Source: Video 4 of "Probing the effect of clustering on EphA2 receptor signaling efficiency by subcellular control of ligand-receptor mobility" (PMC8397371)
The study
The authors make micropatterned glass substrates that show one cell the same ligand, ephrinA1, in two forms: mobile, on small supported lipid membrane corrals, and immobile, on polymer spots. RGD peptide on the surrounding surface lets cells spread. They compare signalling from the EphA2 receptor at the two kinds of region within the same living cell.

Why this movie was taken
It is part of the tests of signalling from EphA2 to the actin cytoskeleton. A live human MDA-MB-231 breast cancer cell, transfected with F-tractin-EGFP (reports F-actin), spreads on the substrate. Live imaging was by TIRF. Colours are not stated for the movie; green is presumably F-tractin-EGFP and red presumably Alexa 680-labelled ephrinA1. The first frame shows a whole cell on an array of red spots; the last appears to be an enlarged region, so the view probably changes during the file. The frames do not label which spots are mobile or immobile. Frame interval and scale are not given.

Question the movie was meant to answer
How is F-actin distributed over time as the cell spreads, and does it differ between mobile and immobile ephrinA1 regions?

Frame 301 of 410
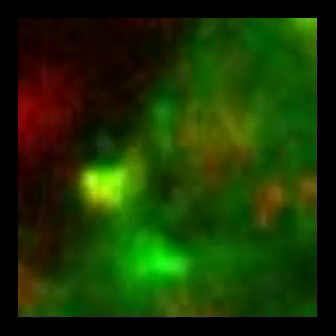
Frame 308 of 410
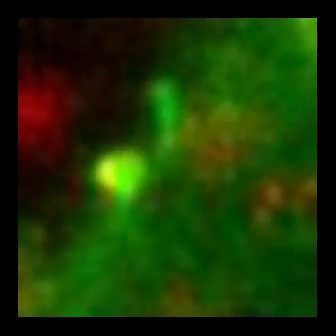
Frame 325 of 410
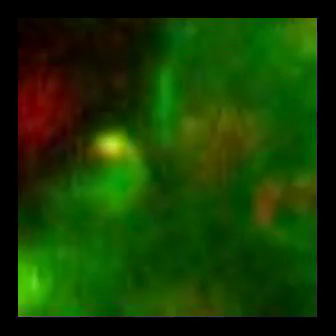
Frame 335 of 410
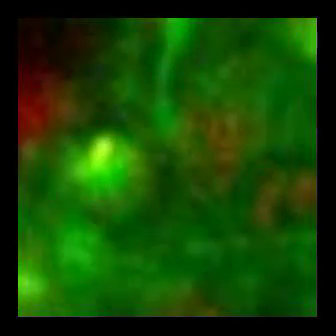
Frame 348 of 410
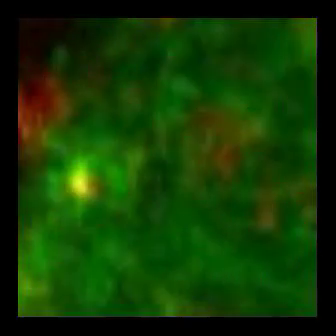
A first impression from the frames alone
Comet-like step: the ligand cluster moves ahead of an F-actin tail, then stalls and reverses. Seen: actin shifts from beside the ligand (308) to a trailing position (316-328) while the ligand advances away from the lower edge. The ligand then stops within its disc outline, and by 348 it has gone back. Established: clustered phosphotyrosine-Nck-N-WASP systems can drive actin-based motility, as vaccinia virus does, and Nck binding to Eph receptors has been reported. Inference: this receptor cluster may briefly break symmetry and be propelled laterally in the fluid bilayer, instead of only being carried inward by retrograde flow. If general, EphA2 condensates would be self-moving signalling particles until a barrier stops them.

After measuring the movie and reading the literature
Receptor cluster wanders inside its corral with actin
One clump of EphA2-bound ligand does move across its membrane patch with actin trailing behind it for about ten frames, but actin lay behind it beforehand in only 2 of its 7 moves, so self-propulsion is not supported and what moves it is unknown.

Under the spreading cell, ligand in one fluid membrane corral collapses into a single cluster that then gathers F-actin. The authors show this cluster in Fig. 5C as their example of local actin polymerization. The flagged step comes later, only in the movie.

Seen: the step is real, as 1 event in 1 cluster. The close-up is a fivefold enlargement of the whole-cell view and the substrate barely drifts. From frame 308 to 328 the ligand moves from near the corral centre to its rim, about 0.9 um by 322, while actin becomes a tail below it. At 315-324 the movement points almost exactly away from the actin (cosine 0.80-1.00). It stops at the rim, slides left and crosses to the left side, so 'reverses' is only partly right.

Untested: the cause. Deciding it needs Arp2/3 or N-WASP inhibition and tail photobleaching, which this file cannot supply. What can be tested is whether actin position foretells movement. It lay behind this cluster beforehand in 2 of 7 segments, the two that cover the flagged bout, and on the side moved toward in 3 of 7. Over 28 bright tracks in this one cell, forward correlation was slightly negative and comet-like runs numbered 3, against a time-shifted mean of 3.6. These results give self-propulsion no support. They do not refute it for this cluster: an artificial tail was recovered across tracks (r = 0.21) but not here, where green is saturated.

My alternative, shifting by surrounding actin with a trail left behind, is also weak. In this cluster, actin correlates with past movement, yet that is absent across tracks. Actin in a ring outside the corral does not predict this cluster's moves (r about -0.06). Across tracks it does so only faintly (r = 0.128 +/- 0.033; positive in 19 of 27; individually significant in 3). The cell margin advanced during the step, but that measure includes the cluster's own green. I therefore put it at 45%, with random wandering or remodelling a serious rival at 35%.

Videos 1 and 2 have no actin label; large ligand moves occur in 4 of 12 and 2 of 20 tracks there, some of them peak switches.

The nearest paper opened, PMC6624021, shows LAT condensates moved by actin through Nck and N-WASP; vaccinia tails use the same adaptors (PMC9333988). The source reports actin at the cluster but, in what I read, not its motion. What is left as new is one short bout, selected by eye.

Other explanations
1. Brief actin-based self-propulsion, as proposed (about 15%). Needs actin behind before moves: 2 of 7 segments in this cluster; across tracks, before-move cosine > 0.5 in 10 of 39 bouts and < -0.5 in 12 of 39. Needs positive forward correlation: -0.15 to -0.24 in this cluster (lags 0 to +5), not significant by time shift (p for a positive effect 0.70-0.92); -0.077 +/- 0.022 at lag 0 over 28 tracks, a small negative that tracking noise and confinement can produce. Needs more comet-like runs than chance: 3 against a time-shifted mean of 3.6, range 2-7; the flagged event is one of those 3. Test limits, which favour the rival: an injected tail was recovered in the population at lag 0 (r 0.21, 7 runs) but not at lag 2 and not in this cluster (-0.04), whose green is saturated. Also for it: NCK and N-WASP enrich at these clusters; before 310-322 ring actin was also behind (-0.76). Slowness (0.1-0.2 um/min, estimated, versus about 0.1-0.2 um/s for vaccinia, established knowledge) is against simple comet motion.
2. Carriage by inward retrograde flow alone (about 5%). The step goes outward/upward; local flow unresolved (the method recovered a known 2,-1 px shift).
3. Random wandering or remodelling of a deformable cluster, with peak switching, unrelated to actin (about 35%). For: ring actin does not predict this cluster's moves; shape changes crescent-bar-blob; dimming at 341-344. Against: the peak moves continuously over 308-328.
4. Drift, bleed-through or codec artefact: rejected.

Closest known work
Nearest opened: PMC6624021 (passages): LAT condensates couple to moving actin through Nck and WASP/N-WASP, and without that clutch are still propelled, less efficiently, by moving actomyosin. Same adaptors and a mobile membrane condensate; differs in receptor and cell, and actin moves the condensate rather than a self-made tail. Left as new: only that one EphA2-ephrinA1 cluster shifts within a corral with actin briefly trailing, 1 event. Others opened in passages: PMC9333988, Nck/Grb2/N-WASP vaccinia actin tails, a virus rather than a receptor cluster; PMC10715734, N-WASP/Arp2/3 foci move inward and B-cell contraction pushes BCR clusters; PMC4355629, TCR microclusters move with centripetal F-actin flow. Not opened, abstracts only: PMC4238058 (nephrin/Nck/N-WASP clusters on bilayers), PMC10883800 (vaccinia Nck). No paper on comet-like EphA2 cluster motion was found in 8 searches; papers outside open PMC were not searched.

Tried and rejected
Drift, frame repeats, red-green bleed. Forward lag correlation: no positive effect in the target or 28 tracks. Backward lag correlation: positive in the target (n=2, lag -4: projection p=0.01; weaker at n=4, p=0.07; n=6, p=0.22), absent across tracks, so the wake is not general. 39 bouts: mean during-move cosine -0.13; > 0.5 in 10, < -0.5 in 14; after-move > 0.5 in 18, < -0.5 in 7. Time-shifted null and injected tail. Ring of surrounding actin: nothing in the target, weak in the population. PIV: inconsistent. Cell edge: contaminated. The 28 tracks were chosen by red contrast, not by the authors' mobile labels, and may include debris or immobile spots; all are from one cell.

